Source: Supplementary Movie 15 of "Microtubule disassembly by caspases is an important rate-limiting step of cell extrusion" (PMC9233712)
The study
The authors film the single-layer epithelium of the Drosophila pupal notum (back of the thorax), where dying cells are expelled, and test how the cytoskeleton and caspases relate to cell shape and cell expulsion.

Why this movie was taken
It is a local microtubule perturbation. Pupae (about 16 h after pupal formation) were injected with colcemid, a microtubule-depolymerising drug, and imaged about 1.5 h later. Light at 405 nm (labelled UV) can inactivate colcemid locally, and was pulsed in one restricted region. Top row: control region without UV; bottom row: UV-exposed region. Left: merge; middle: EB1-GFP (green in merge), which binds growing microtubule plus ends; right: E-cad-tdTomato (magenta in merge), marking cell-cell junctions. Single z-plane, one frame per second, 0 to 239 s. Scale bar 10 µm. The caption gives no description; the movie was identified from its number, the text and the panel labels.

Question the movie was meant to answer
Do the EB1-GFP signal and the apical size of the cells change over these minutes, and do the two regions differ?

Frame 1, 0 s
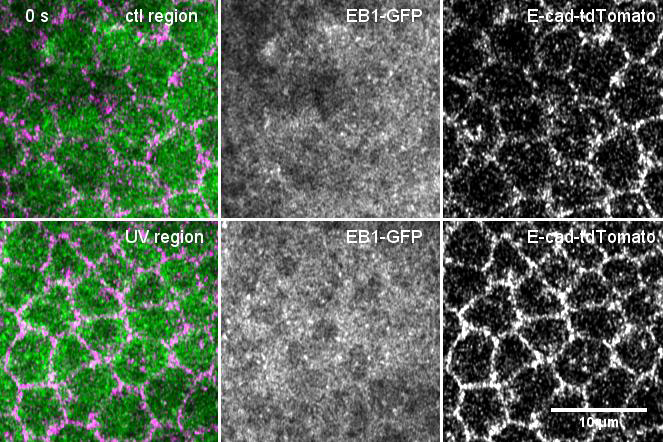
The pupal notum is a single sheet of epithelial cells held together near their apices by belts of E-cadherin, which couple each cell to its neighbours' actomyosin. Inside each cell, microtubules grow and shrink continually. EB1 rides on their growing plus ends, so in an untreated cell EB1-GFP would be expected to form moving comets, while EB1 without growing ends to bind spreads through the cytosol. Colcemid binds free tubulin and blocks assembly; 405 nm light inactivates the drug, so microtubules should regrow only where it falls. The test is whether restoring them changes the cells' apical size, as it might if microtubules help hold the apex open.

At 0 s both regions look largely depolymerised: EB1-GFP is a grainy haze filling the cells, with scattered bright specks but no clear comets or aligned tracks, though one still frame cannot show whether any speck is moving. The E-cadherin belts enclose polygonal apices, about 4-5.5 µm across in the UV region and 5-6.5 µm in the control, and the sheet appears intact, with no obvious cell being expelled. Control belts look broken in a single frame, probably because their E-cadherin signal is weaker and noisier rather than because they are incomplete, so apical size is best judged over several seconds and within each region.

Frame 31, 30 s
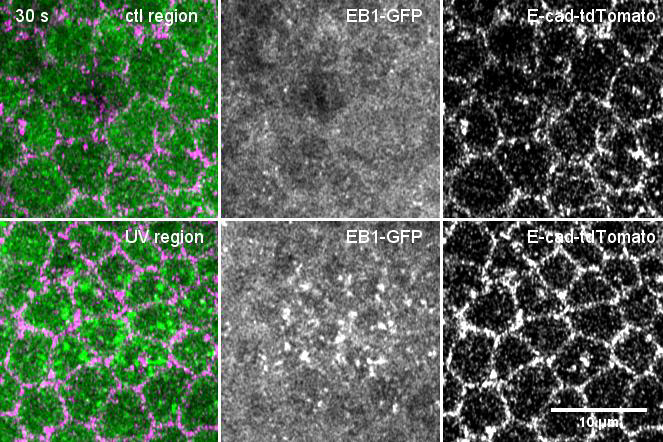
Cells in the UV region are starting to regrow microtubules. EB1-GFP gathers there into bright puncta, which are sparse at about 10-15 s, distinct by 20 s, and larger and more numerous by 30 s, several per cell. They concentrate in the central cells and thin out toward the edges, as expected if light is inactivating colcemid mainly there and freeing tubulin to polymerise. Control cells gain no such puncta; their EB1 stays diffuse and looks, if anything, smoother, so time alone does not explain the recovery.

The puncta are compact rather than comet-shaped tracks. They are probably clusters of new plus ends near nucleation sites, or ends growing through this single plane along the cell's height; the frames cannot separate these.

The E-cadherin belts in the UV region keep the same polygonal arrangement, with no clear change in apical size. Plus-end recovery thus precedes any visible shape response. Control junctions fade in and out, more likely from focus than remodelling.

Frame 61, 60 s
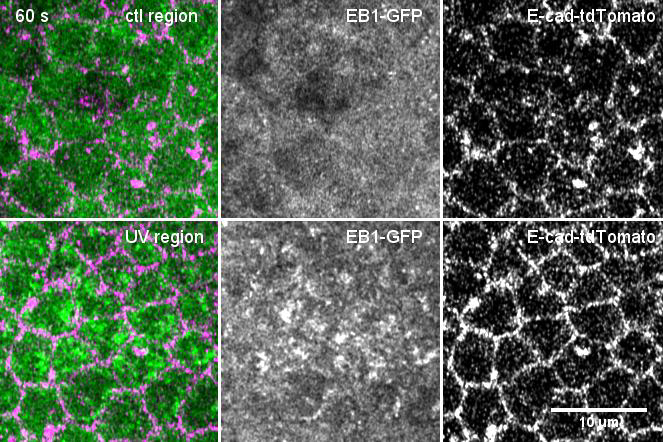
Microtubule regrowth in the UV region is moving from isolated starting sites to a denser, more widespread array. Until about 40 s, EB1 sits mostly in compact clusters. From about 45 s, short streaks and chains of smaller puncta appear between them, and by 60 s EB1 fills much of the central cells. It also reaches cells farther out, where some puncta line curved paths close to the E-cadherin belts. Plus ends are probably growing away from the early clusters and, in places, running along the cell cortex. Light or active tubulin spreading beyond the most strongly exposed cells could explain the wider recovery, but these frames cannot trace individual ends.

Control cells still show only diffuse EB1, consistent with continued drug block. Their belts are faint but can be followed over several seconds, so the lack of clusters is not simply a missed junctional plane.

The UV-region cells keep their neighbours, and their apices have changed by only 1-2% on average, barely beyond the spread between cells. Rebuilding the first microtubules takes well under a minute, so any mechanical effect must follow more slowly.

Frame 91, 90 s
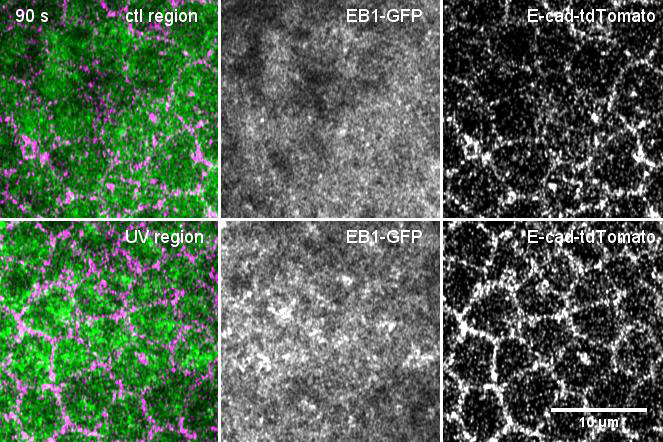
The UV-region cells are now beginning to widen at their apices, some 40-50 s after the first plus ends reappeared. Nine interior cells average about 5% more apical area by 90 s than at the start, while control cells average about 1% with larger scatter. The increase is too slight to see from frame to frame, but it fits microtubules helping to hold the apex open; the order in time alone does not prove that they cause it.

Regrowth itself looks more like upkeep of a dynamic array than a further burst of new sites. EB1 spreads into a finer, more even grain through the central cells, while a few dense clusters persist at about the same places within their cells from 60 to 90 s. Such lasting clusters would fit sites that keep launching new plus ends, since EB1 itself exchanges on growing ends in under a second in HeLa cells [PMC4791250]. By contrast, the curved row of puncta near the junctions of the lower cells fades by about 80 s, so that cortical growth was brief or left the focal plane.

Control cells gain a patchier EB1 haze and a few faint specks by 90 s, but no comparable clusters. Their junctions also change in visibility, so a small focus shift is likelier than recovery.

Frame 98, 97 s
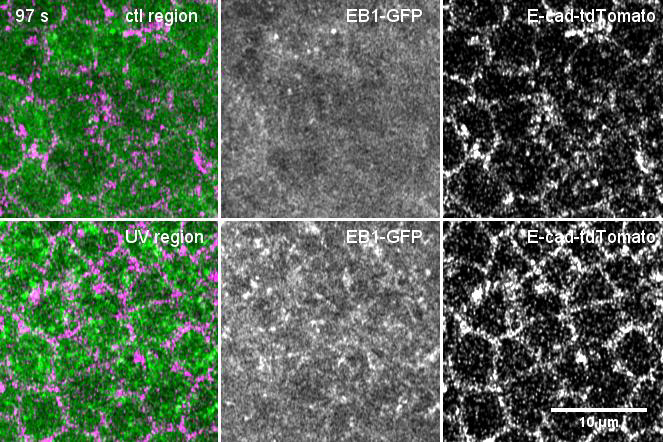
The UV-region cells still carry an array of growing plus ends, but the movie now samples a different slice of it. Between about 94 and 97 s, the dense EB1 clusters in the central cells give way to smaller, scattered puncta, with more of them in the cells at the upper edge. Over the same seconds, E-cadherin belts break up in some UV-region cells while others stay sharp, and the control's EB1 haze smooths out as its junction pattern changes. A simultaneous change in both regions points to a small shift in tissue height rather than a sudden collapse or redistribution of microtubules.

Control cells show a few discrete EB1 specks by 97 s, perhaps drug-resistant growing ends or nucleation sites coming into the plane. They remain far sparser than in the UV region, so the difference in recovery holds.

The broken outline of one large UV-region cell is not evidence of constriction. Its apex and those of its neighbours keep the slight enlargement reached by 90 s, with no abrupt jump as the plane shifts, so the widening does not look like a product of this height change.

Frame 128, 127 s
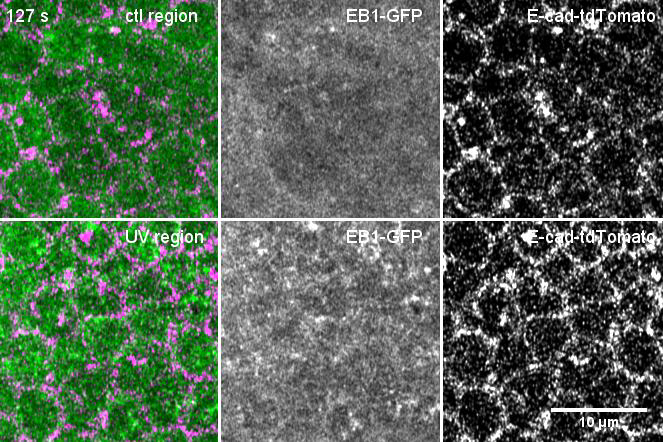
The UV-region cells keep an active microtubule array without building it much further, while their apices go on widening slowly. At about 107 s EB1 forms fine streaks and chains through the central cells, and at 112-117 s bright clusters stand out again in some of them, so plus ends are still growing well after the first burst. By 122-127 s the central signal is hazier, with the brightest puncta mainly in the cells at the upper edge. The E-cadherin belts sharpen at 112-117 s and turn grainy again over those last seconds, so this late fading probably reflects tissue height, although some loss of growing ends cannot be excluded.

The belt that looked broken at 97 s is again largely continuous at 112-117 s, supporting the focus explanation. UV-region cells keep their neighbours, and interior apices average about 9% above their starting area by 122-127 s. A stretch spread over most of these cells suits a patch that is relaxing or being held open together, rather than one cell growing at a neighbour's expense.

In the control, a few EB1 specks stay within the same upper cells while the rest remains diffuse. Their persistence fits stationary nucleation sites or aggregates better than travelling plus ends.

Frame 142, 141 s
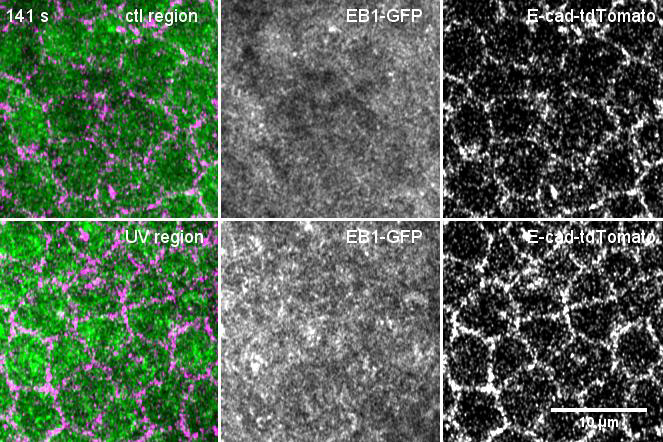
The UV-region cells have kept their growing microtubule ends, and the fading seen around 127 s was mostly a matter of tissue height. From 127 to 139 s, their EB1 stays a grainy haze with scattered puncta while the E-cadherin belts remain fragmented. By 141 s, within about two seconds, the belts become sharper and dense EB1 clusters stand out in left-hand and some central cells. Because the control changes at the same moment, the imaged plane has probably returned to near its earlier level; plus ends may be richer at this height than in the slice sampled before.

This plane also gives a fairer comparison. Control cells now show fairly complete belts, yet their EB1 is only patchy haze with a few specks, so their lack of clusters is not simply due to missing the junctions. That fits continued drug block.

The return of the plane also tests the widening of the UV-region apices. Interior cells are about 10% above their starting area, against about 5% near 90 s when the plane was similar, so the gain was kept and extended. A slow residual change in height could still contribute, but a reversible focus shift does not explain it. Control cells average about 4% larger, with some smaller and some larger, which is no consistent response.

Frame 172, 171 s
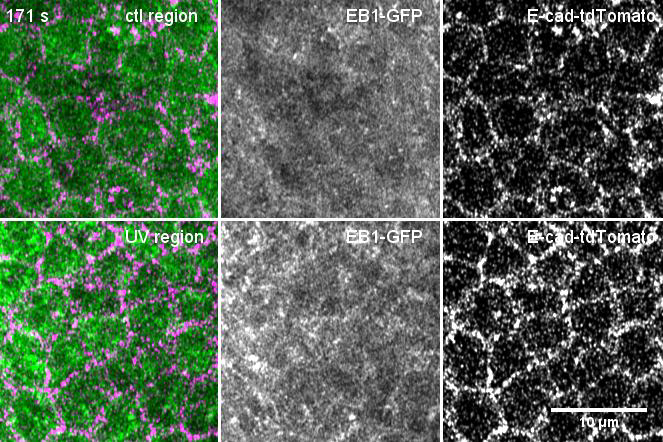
The UV-region cells keep growing microtubule ends and keep widening, but EB1 is becoming less concentrated in the central cells. The dense clusters seen there at 141 s thin into finer, scattered puncta by about 161-166 s, while a cluster in a left-hand cell stays at about the same place through 171 s. The haze in the central cells dims along with the puncta, whereas the left-hand cells grow slightly brighter. A drop in total EB1-GFP suggests bleaching of the most exposed cells at least as much as dispersal of growth sites; a slight tilt of the tissue could add to it.

Control cells still show mostly diffuse EB1 with isolated specks, consistent with continued drug block. In one lower control cell, a compact group of E-cadherin spots lasts throughout and loosens into several spots inside the outline, and a larger compact body is visible at the far side of the control region by about 157 s. These may be endocytic or recycling vesicles, or aggregates, but one plane cannot tell.

Neighbour relations hold in the UV region, and interior apices average about 14% above their starting area at 171 s. The widening is slow, a few per cent per minute, and continues after the plus-end signal has stopped rising.

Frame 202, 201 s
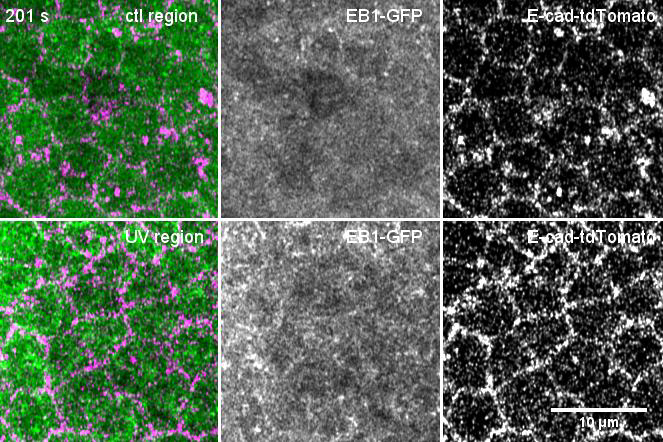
The UV-region cells still hold growing microtubule ends, now mostly a fine, dispersed population, and their apices remain enlarged. The left-hand EB1 cluster that outlasted the others loosens into a patch of small puncta by about 201 s without vanishing, and left-hand cells keep the richest signal, with bright spots also in cells at the upper edge. Central cells lose haze as well as puncta, cell by cell, which points to bleaching of EB1-GFP in the light-exposed patch more than to dispersal alone. A change in tissue height remains possible, since upper belts become grainier.

Control cells keep a smooth EB1 haze with a few specks, so the drug block appears to hold. The compact E-cadherin body at one side of the control region persists, and spots recur inside the lower cell; both could be vesicles or aggregates, and neither accompanies visible constriction.

UV-region cells keep their neighbours, and interior apices average about 15% above their starting area at 201 s, little more than at 171 s. The widening may be slowing as tension across the patch settles, though the measurement is too coarse to be sure. Control apices average about 1% above their start.

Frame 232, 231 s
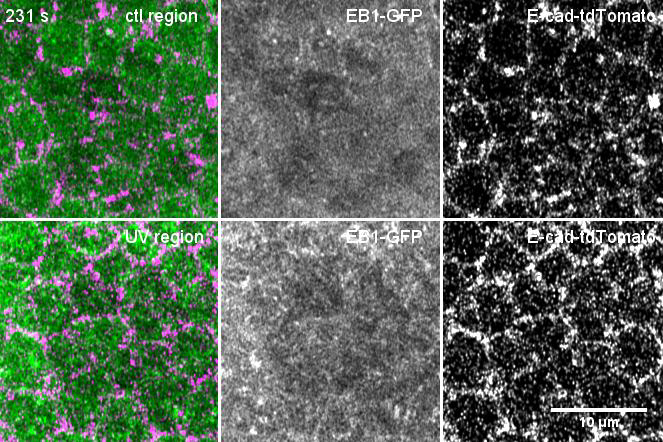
The UV-region cells are still growing microtubules almost four minutes in, without adding to the array. EB1 stays as fine grain and scattered puncta, clearly brighter in the left-hand and upper-edge cells than in the centre. In the left-hand cell, a compact cluster stands out again at 226-231 s within the looser patch there, so a lasting nucleation site probably fires intermittently or drifts in and out of the plane. The dim central cells meet brighter neighbours along their E-cadherin belts, so the loss follows whole cells. Bleaching of cytosolic EB1-GFP in the exposed cells would produce that pattern; drug diffusing back would free EB1 from ends but should not remove its haze. The outer cells have also brightened, so some tilt of the tissue is likely too.

Control cells keep diffuse EB1 with a few fixed specks, so the block still appears to hold. Their compact E-cadherin body persists beside unconstricted cells.

UV-region cells keep their neighbours, and their interior apices remain about 15-16% above the starting area, with no return toward it as central EB1-GFP dims. That is what bleaching of the reporter, rather than renewed loss of microtubules, would give, though a slow mechanical recoil could also lag behind.

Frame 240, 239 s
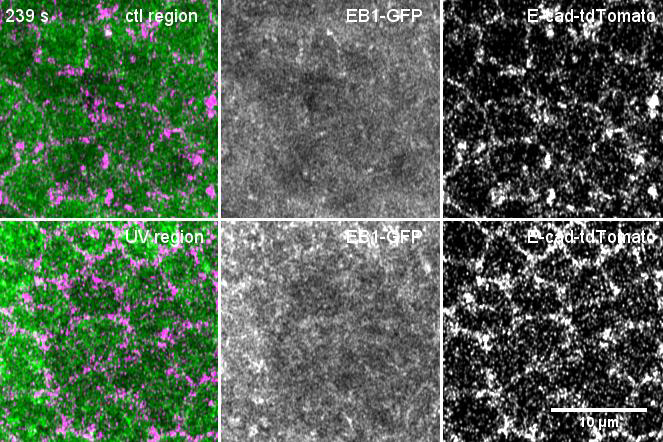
The UV-region cells end the movie with recovered microtubule ends and wider apices, and little changes in these last eight seconds. EB1 remains a fine grain with scattered puncta, richest in the left-hand and upper-edge cells. The left-hand cluster is still recognisable at 238 s and looser at 239 s, a change within its earlier fluctuations. It therefore still fits a long-lived nucleation site with variable output or visibility in this plane.

Control cells keep diffuse EB1 and a few specks in the same upper cells, so drug block probably persists. They received no 405 nm light, however, so this comparison alone cannot separate drug inactivation from other effects of light.

E-cadherin belts flicker between broken and continuous in single frames, but over several seconds they outline a consistent difference. Nine interior UV-region cells end about 16% larger in apical area than they began, each by roughly 6-23%, while five control cells end from about 11% smaller to 9% larger and average close to no change. This is a modest, gradual opening of the apex, the direction expected if microtubules support it. Cell expulsion in this tissue takes about 20-25 minutes [PMC10323232], so four minutes cannot show whether the opening continues or affects expulsion.

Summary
The pupal notum is a single-layer epithelium whose E-cadherin belts join cell apices, while microtubules may help set apical size. Colcemid blocks tubulin assembly, so at 0 s EB1 is mostly a haze in both regions, with few convincing growing ends. In the UV region, sparse EB1 puncta appear by about 10-15 s and become numerous by 30 s, consistent with light inactivating the drug and tubulin resuming assembly. Streaks and finer grain spread between these sites from 45-60 s, and the array then holds a plateau to about 90 s. Apices in this region stay the same size for the first 45-50 s, then widen slowly: about 5% more area by 90 s, 10% by 141 s and 16% at the end. Control cells keep diffuse EB1 with a few fixed specks and show no consistent size change. Late in the movie the central UV-region cells lose EB1-GFP, haze included, probably in part by bleaching. Both sheets stay joined and no expulsion is seen. Shifts in tissue height, notably around 94-97 and 140 s, explain abrupt changes in EB1 and junction continuity in both regions.

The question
Yes on both counts, with limits. EB1 changes and differs between regions: area covered by puncta in the UV region nearly doubles between 0 and 40 s, while control cells gain no comparable clusters, even when their belts are fairly complete at 141 s. Apical size also differs. Nine interior UV-region cells all enlarge, by 6-23%, and average about 16% by 239 s; matching the whole junction network gives 15%. Five interior control cells range from 11% smaller to 9% larger, averaging 0-3%, and matching their network gives 4%, with a poorer fit. The gain passes smoothly through both height shifts, so they did not create it, but a slow height or tilt change in a single plane could contribute. This is one small patch in one pupa, and the control received no light. Height-corrected stacks and a drug-free UV control are needed to assign the widening to microtubules.

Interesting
Apical widening begins about 40 s after plus ends return and continues after EB1 has stopped rising. Microtubules may need to build up before they bear load, or the tissue may relax slowly against its neighbours. Confidence is good for the order, low for the cause. Varying the light dose, and the same light without drug, would test this.

EB1 clusters recur near the same places in some UV-region cells (60-90 s; left-hand cell at 141-171 and 226-239 s). These may be lasting noncentrosomal nucleation sites. Confidence is moderate for the recurrence, low for the identity. Imaging EB1 with γ-tubulin or Patronin in fast stacks would test this.

Late EB1 is weaker in the central UV-region cells than at the upper and left-hand edges (171-239 s). The loss includes the haze and follows cell outlines, which favours bleaching of cytosolic EB1-GFP over drug diffusing back; outer cells also brighten, so tissue tilt is not excluded. Confidence is moderate. A second fluorophore on tubulin, plus a drug-free region given the same light, would separate these.

